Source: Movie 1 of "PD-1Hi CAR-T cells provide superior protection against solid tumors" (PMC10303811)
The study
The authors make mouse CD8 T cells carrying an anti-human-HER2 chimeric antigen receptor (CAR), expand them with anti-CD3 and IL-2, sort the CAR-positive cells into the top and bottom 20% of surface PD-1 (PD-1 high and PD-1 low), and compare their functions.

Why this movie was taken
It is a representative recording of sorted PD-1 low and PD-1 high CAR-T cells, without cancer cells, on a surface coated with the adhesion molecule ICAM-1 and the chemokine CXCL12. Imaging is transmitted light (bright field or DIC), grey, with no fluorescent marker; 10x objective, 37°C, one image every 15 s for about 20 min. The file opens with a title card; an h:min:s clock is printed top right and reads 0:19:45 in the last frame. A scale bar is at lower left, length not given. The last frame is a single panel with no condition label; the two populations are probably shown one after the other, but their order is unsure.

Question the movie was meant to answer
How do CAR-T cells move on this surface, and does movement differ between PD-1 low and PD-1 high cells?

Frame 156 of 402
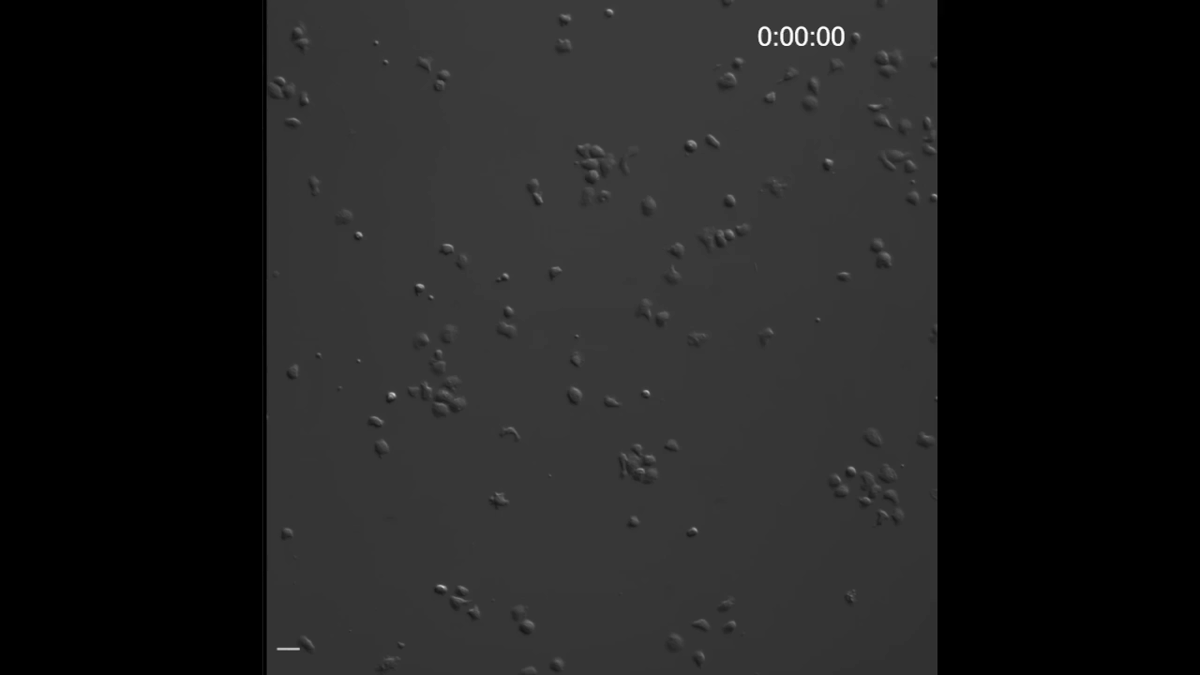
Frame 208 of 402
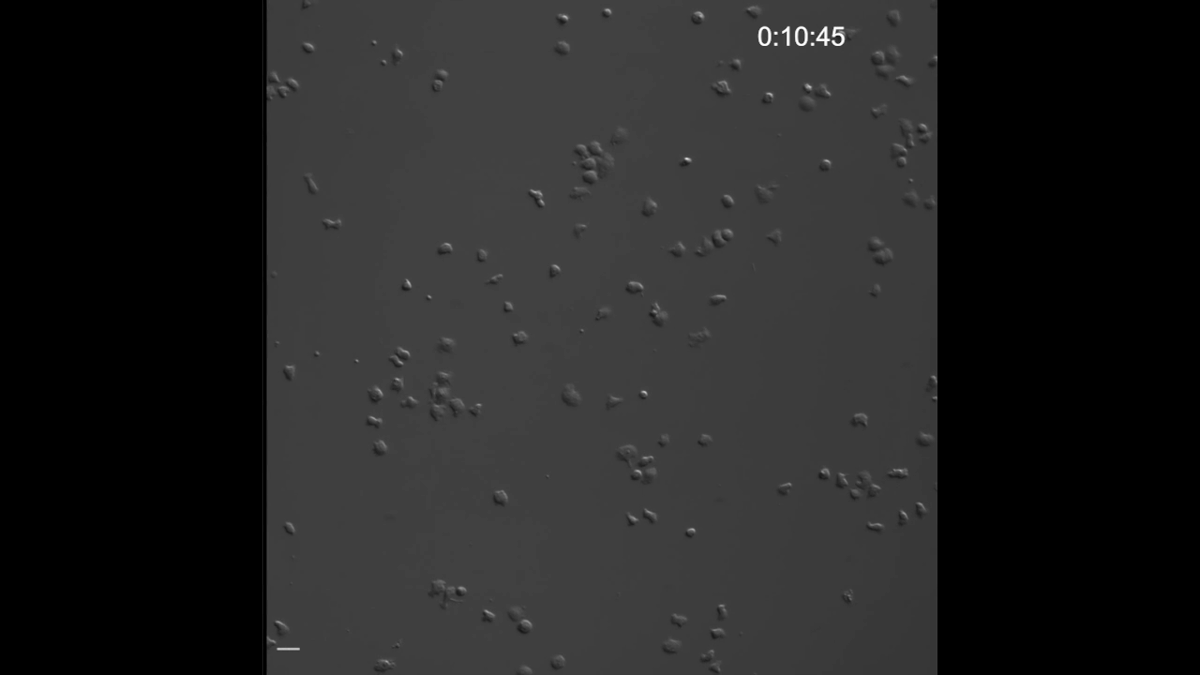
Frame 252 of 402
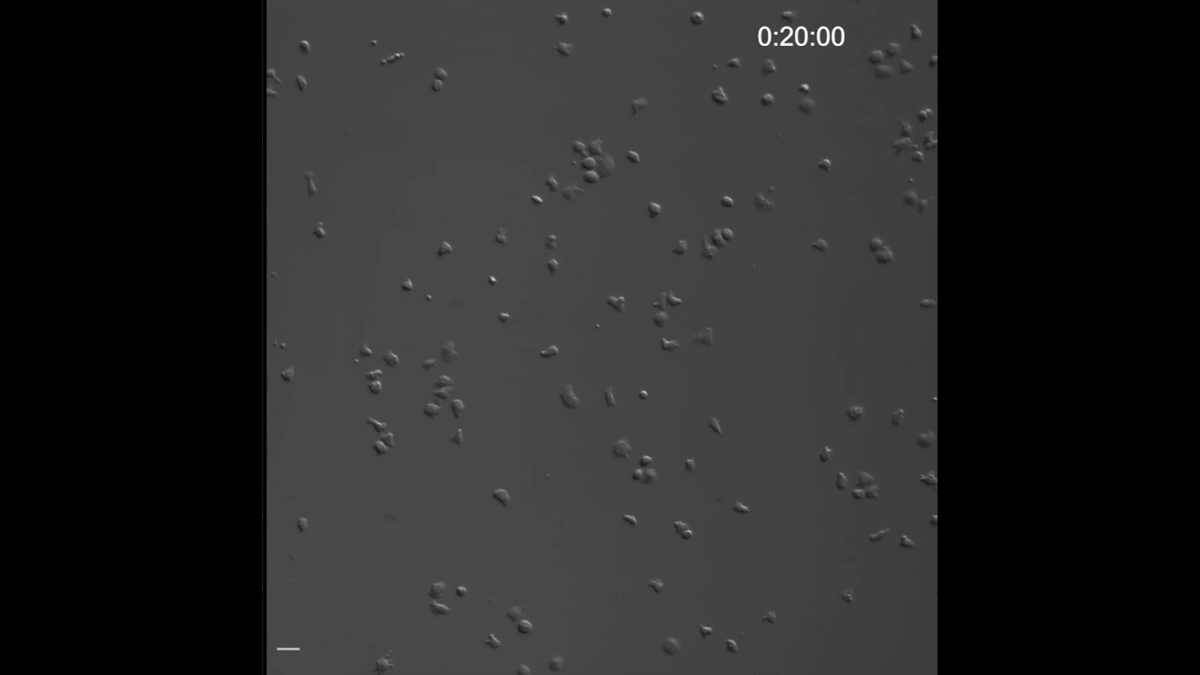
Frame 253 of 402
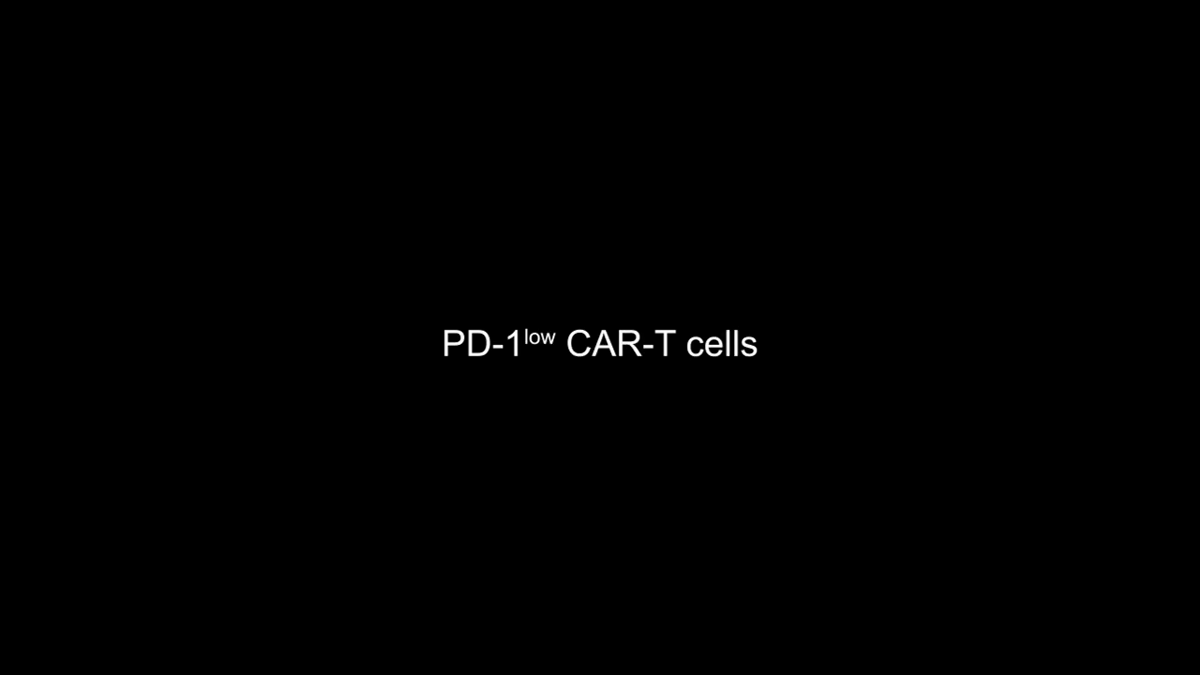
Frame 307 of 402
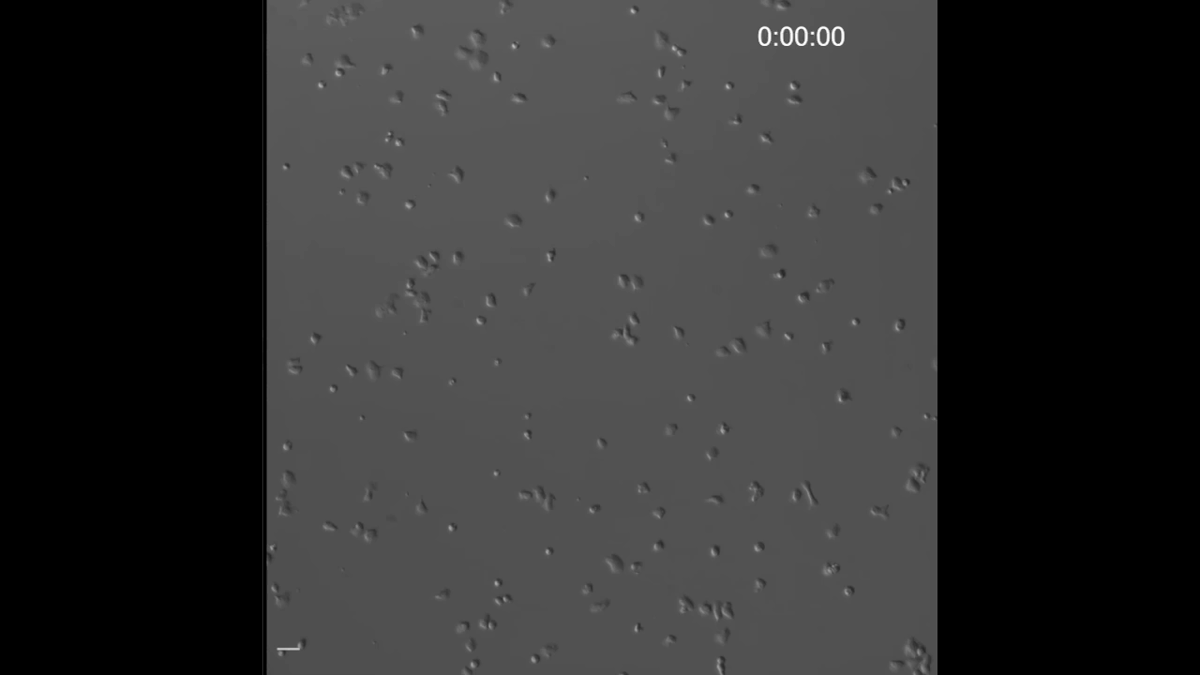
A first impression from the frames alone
The populations differ mainly in how many cells crawl, not in how fast crawlers go. Seen: PD-1 high frames 156, 207 and 252 can almost be overlaid, with clusters, pairs and many single cells in place. PD-1 low frames 307, 356 and 402 are extensively rearranged. My earlier measurements gave about half of PD-1 low cells moving two diameters or more in 10 min, against 10-20% of PD-1 high cells, while crawler path speed differed by only about a fifth. Inference: the difference looks more like a switch between a sessile and a crawling state than graded slowing. That points to polarity initiation or rear release rather than the actin motor. HER2 targets are absent, so an intrinsic cell state is more likely than PD-1 signalling at a tumour contact. Each population is one field.

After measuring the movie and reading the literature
Fewer PD-1-high CAR-T cells crawl, and more slowly
In one pair of recordings, 47 of 132 PD-1-high CAR-T cells but 129 of 193 PD-1-low cells travelled in their first five minutes of tracking; the PD-1-high travellers were also about a quarter slower, so the gap is partly, and probably mostly, in how many cells move.

First, what cannot be tested: each population is one field, recorded separately, and no other movie repeats the tumour-free assay. Movie 2, with tumour cells and few tracks, shows no clear difference. Cause and mechanism are untested.

T cells on ICAM-1 crawl or stay put, so a lower mean speed can mean fewer crawlers, slower crawlers, or both. The first reader proposed mainly the first.

The observation is real in this pair. In the first five minutes of each track, 47 of 132 PD-1 high cells and 129 of 193 PD-1 low cells moved more than 10 px. Without tracks, 50% of PD-1 high but 19% of PD-1 low sites were still occupied after 10 min, chance-corrected. All quadrants and isolated cells agree. Drift, brightness and clumps do not explain it. Larger cell size explains a part: 41% against 70% move when size-matched. If every lost cell had moved, the 10-min gap would shrink to 41% against 67-73%.

The interpretation is partly supported. Movers are also slower, 1.38-fold (1.24-1.54). Uniform slowing fails at both ends of the distribution. Resampling tracks, a model with both changes won 68 of 68 times, and the fraction part was the larger in 82%: fraction ratio 1.85 (1.35-3.2), speed ratio 1.52 (1.26-1.75). But fraction-only beat speed-only in only 72%, and with one window per track adding slowing did not improve the fit. So 'mainly how many' is likely, not shown.

A switch between two states is not established. Speeds are broad. PD-1 high cells appear to stop more often and start less often, but PD-1 low tracks simply slowed by half give much of the same pattern. I therefore withdraw the claim about switching rates. Nothing separates polarity initiation, rear release or the actin motor.

The paper reports lower velocity, track length and meandering in PD-1 high cells (Fig 3A). Its Methods exclude static cells and short tracks, so Fig 3A compares movers; its roughly 1.3-fold velocity ratio resembles my mover ratio. Slow fractions appear in Fig 3D with tumour cells present, 63% against 22%. Supplemental Figure 2's image could not be opened. The authors already infer an intrinsic difference.

The nearest other paper opened, on Orai1, explains mean velocity by pausing in confined human T cells, but not in open ICAM-1 space. What is left as new is small: the moving fraction without tumour cells, and its share of the gap. Re-analysing the authors' four experiments with static cells kept would settle it.

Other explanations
1) Graded slowing alone. For: broad distributions; best-scale KS only 0.11; it reproduces much of the apparent switching, and speed-only beats fraction-only in about 19 of 68 resamples. Against: misses both ends of the distribution; loses to 'both' in 68 of 68. 0.15.
2) Clumps or density. For: clumps in the PD-1 high field. Against: isolated cells show the same ratio; adjusting for neighbour distance alone leaves the odds ratio at 4.5. 0.05 as main cause.
3) Cell size or cycle stage. For: PD-1 high cells larger, 17.0 against 15.8 px; odds ratio falls 4.5 to 3.5 with size and to 3.2 with size and neighbours; size-matched 41% against 70%. A partial contributor; area also reflects spreading and focus. 0.2 as a substantial part.
4) Well, coating or focus differences between two separately recorded fields. Cannot be excluded from one field each; the paper's same direction in Fig 3A (one of 4 experiments) and on CXCL10 (text) argues against it for direction, not for size. 0.25 as a substantial part.
5) Sorting antibody left on PD-1 high cells: untested. 0.1.
6) Debris or dead cells: 11 and 13 small objects, removed; larger dead cells not excluded. 0.05.

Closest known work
PMC10303811 (source, opened): nearest. Same cells, same direction, plus slow fractions with tumour present (Fig 3D). Left as new: the tumour-free mobile fraction and the split between fraction and speed, in one field pair.
PMC5747518 (opened in passages): nearest in kind elsewhere. Orai1 block raises mean human T-cell velocity by fewer pauses, not faster crawling, in confinement and lymph nodes; no such effect in open ICAM-1 space, so it does not explain this case. No PD-1 sorting in the passages read.
PMC11089113 (opened in passages): PD-1 knockout raises CTL speed in infected mice, 6.8 to 7.7 um/min; no moving/stationary split in the passages read.
PMC5775504 and PMC6277866 (search abstracts only, not opened): synapse/kinapse time on antigen surfaces; review of PD-1/CTLA-4 and motility.

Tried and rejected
As sole causes: drift, duplicate frames, brightness ramp, debris, clumps, regional effects.
Came out against my reading: (a) changed switching rates, claimed in my first version, are largely mimicked by slowing PD-1 low tracks x0.5, so withdrawn; (b) fraction-only beats speed-only in only 72% of track resamples; (c) 'both' is no better than fraction-only with one window per track; (d) Movie 2 shows no clear difference; (e) lost tracks could shrink the 10-min gap to 41% against 67-73%; (f) size explains part; (g) stationary PD-1 high cells do not change shape more than stationary PD-1 low ones, median 0.082 (n=34) against 0.128 (n=18), a weak measure since debris scores similarly.
Not possible: scale calibration (bar about 23 px, length not given).

